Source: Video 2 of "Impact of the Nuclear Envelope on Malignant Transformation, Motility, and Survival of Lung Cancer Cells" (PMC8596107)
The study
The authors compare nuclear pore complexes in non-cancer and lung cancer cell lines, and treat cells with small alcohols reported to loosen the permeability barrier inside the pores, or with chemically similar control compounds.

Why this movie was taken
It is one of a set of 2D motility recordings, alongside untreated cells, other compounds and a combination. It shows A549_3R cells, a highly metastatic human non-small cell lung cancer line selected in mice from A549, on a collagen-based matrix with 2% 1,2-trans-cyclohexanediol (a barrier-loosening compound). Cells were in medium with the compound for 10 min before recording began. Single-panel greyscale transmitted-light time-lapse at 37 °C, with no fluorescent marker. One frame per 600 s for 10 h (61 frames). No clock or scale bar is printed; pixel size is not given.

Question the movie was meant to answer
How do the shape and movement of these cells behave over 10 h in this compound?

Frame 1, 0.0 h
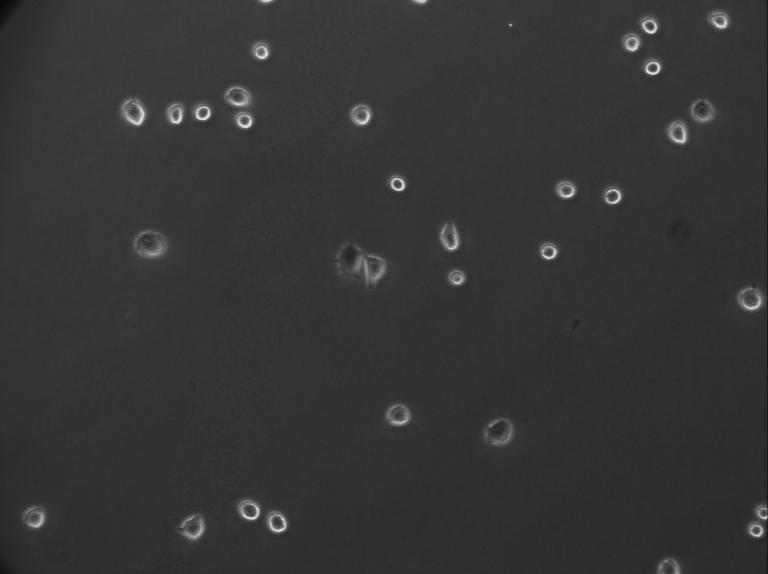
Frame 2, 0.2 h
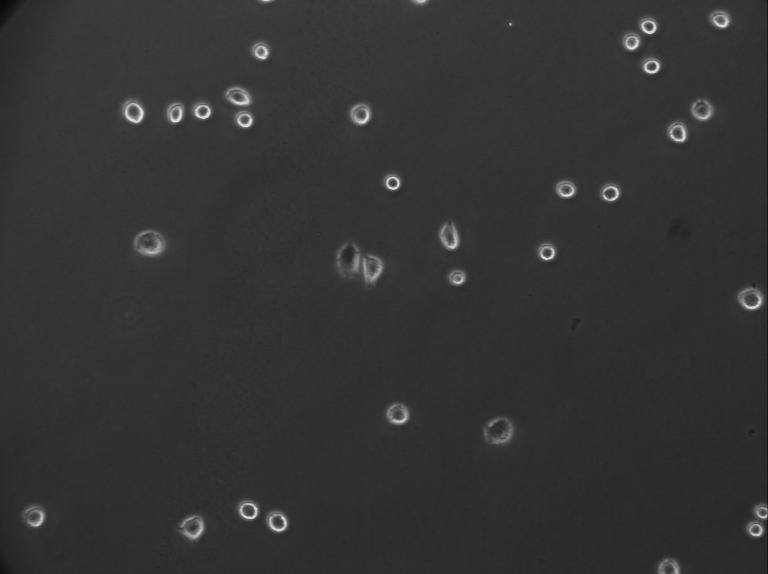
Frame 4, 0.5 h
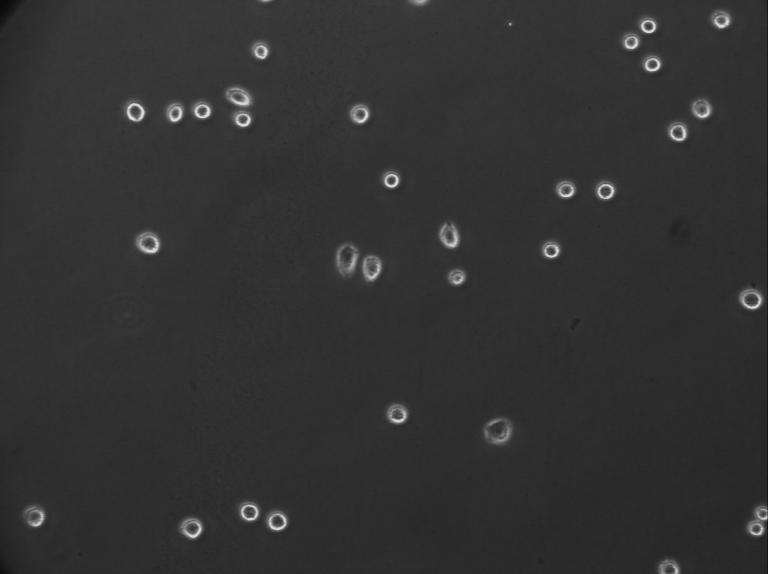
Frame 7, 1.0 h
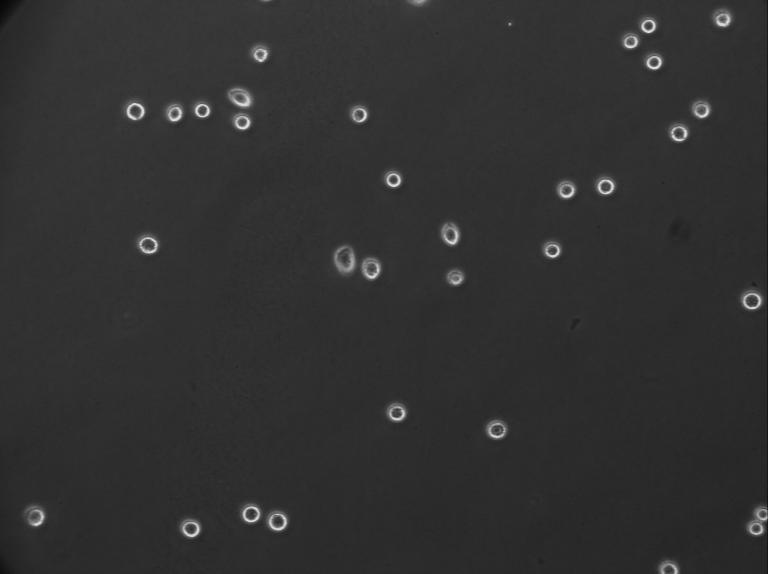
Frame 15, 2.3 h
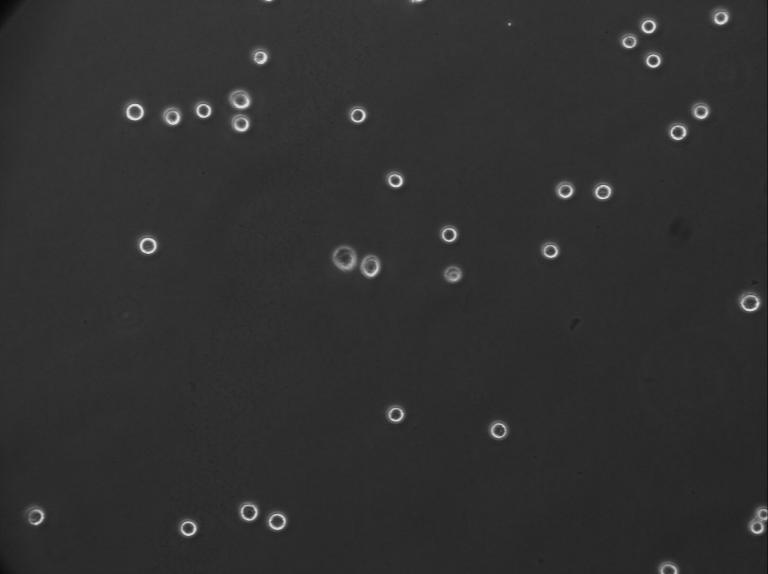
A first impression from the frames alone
Two arrested, rounded cells merge into one smooth round cell in the diol. Seen: two separately rimmed round cells draw together over about 3 h and are still distinct at 4.3 h. They share one dumbbell outline at 4.5 h, are nearly round by 5.0 h, and stay single to the end. By my earlier estimate the merged width fits pooled volumes. Contact alone does not cause this: the large and small cells at the end of the upper-left row stay in contact for most of the movie without merging. Inference: either an unfinished division reverses because the cells have lost adhesion, or two plasma membranes fuse. A membrane-active diol could favour fusion, which has no explanation in the background. Closeness from the first frame makes sisters with an open bridge somewhat likelier.

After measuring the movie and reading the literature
Two rounded cancer cells become one
In one lung cancer cell culture treated with a small alcohol, a single pair of small round cells came into contact and, within about 10 to 30 minutes, became one larger round cell that stayed single for five hours; the cause is untested, but an unfinished cell division running backwards is the likeliest.

What could not be tested comes first. The movie has no nuclear, midbody or cytoplasmic marker, no recording before frame 1, and no second recording of these cells in this compound alone. The one bridge test that could be run did not show a bridge. The cause is therefore open, and everything rests on one event.

The event is real. Most A549_3R cells in 2% 1,2-trans-cyclohexanediol round up within the first hour and barely move. At the lower right edge two complete rims are visible up to 4.33 h. Ten minutes later there is a single dumbbell outline, then an oval, and by 5.0 h a nearly round cell that stays single. The centres approach from 18-21 px to about 10 px and stay rim to rim for 70-80 min first. The merged ring radius is 6.50 px against 5.44 px for the lower cell, a volume ratio of 1.71; 24 of 27 neighbours change by no more than about 17%, but one reaches 1.77. Pooling is compatible, not proven, since the upper cell is clipped by the border. There is no splice or field drift.

The reader's contact control fails: the upper-left pair never touches. In the frames checked, one of one contacts in this movie merged. Elsewhere, none of about five touching groups merged in the two-diol combination or the inactive triol, and I found no repeat in five other movies, sampled by eye.

My best guess, at about 55%, is an unfinished division that reversed. The cells begin as neighbours, the lower one is small for the field, and the product is within single-cell size. In the nearest paper I opened, fibroblasts on soft gels stay joined by a midbody and then regress to one binucleate cell. Against this, the rims start roughly 8-10 um apart with no resolved bridge, contact lasts over an hour without opening, and in detached fibroblasts septin often prevents regression. Fusion of two separate cells remains possible at about 20%. Retraction of a large lobe is possible too; lobes in other diol movies ended with the cell dimming.

The passages I read, Figures 4 and 5 and the supplement text describe rounding and arrest, not merging; Figure 5 shows the merged cell unmarked. What is left as new is narrow: one pair of A549_3R cells merged in this diol. Whether the diol caused it is untested.

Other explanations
1. Fusion of two separate cells, about 20%. For: separate closed rims, no bridge resolved, then prolonged contact and a sudden merge. Against: 0 of about 5 touching groups merged in the combination and 1,2,3-HT movies, although compound and dose differ and many combination cells dim. Within this movie there is no non-merging contact to compare.
2. One cell with a large lobe or bleb pulled back in, about 15%. For: single cells form ring-like lobes in the combination and 1,6-HD movies. Against: those examples ended with cell dimming, not a smooth return, and these two bodies start 18-21 px apart.
3. One cell stacked on, engulfed by, or lost beside the other, about 8%. Against: dumbbell-oval-round sequence with one rim, stable larger radius, no debris or inner rim seen. The clipped edge and lack of a z-stack leave it open.
4. Splice, drift or focus artefact, about 2%.

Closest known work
Nearest opened: PMC4571092 (passages). Fibroblasts on soft gels form midbodies, stay joined for extended periods, then the bridge regresses; about 23% fail and become binucleate. Same: two joined cells become one under poor traction, on film. Differs: cell type, soft gel, known mitosis, nuclei stained.
PMC6702736 (opened, passages). Detached fibroblasts stall before abscission; some become binucleate by furrow regression on re-adhesion; cytochalasin D causes regression on film. Against my reading: septin usually blocks regression while cells stay detached, and Ras-transformed cells divided in suspension.
Abstracts only: PMC3741384, PMC5058720, PMC5735089 (late cytokinesis failure without adhesion); PMC3916343 (hybrids of lung cancer and stem cells); PMC8582398 (review of cancer cell fusion).
Left as new: only that one pair of A549_3R cells merged in 2% 1,2-TCHD. The searches returned no report of merging in these diols, but they match titles and abstracts only.

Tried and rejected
Halo-superposition test for a bridge: no bridge shown; halos overlap from frame 3 and the upper cell is clipped. Thresholded area as a volume measure: rejected, since the pair counts as one object from frame 4; it fell after the merge. Upper-cell ring fits: failed in frames 10-14 and unreliable before frame 20. Upper-left pair as a contact control: not in contact. A two-lobed 1,6-HD cell: began as one cell and ended by dimming, so not a repeat. Two crops were misplaced or cut cells off (partly); the first ring-fit script printed nothing. The last literature search was not run, because the calls ran out.

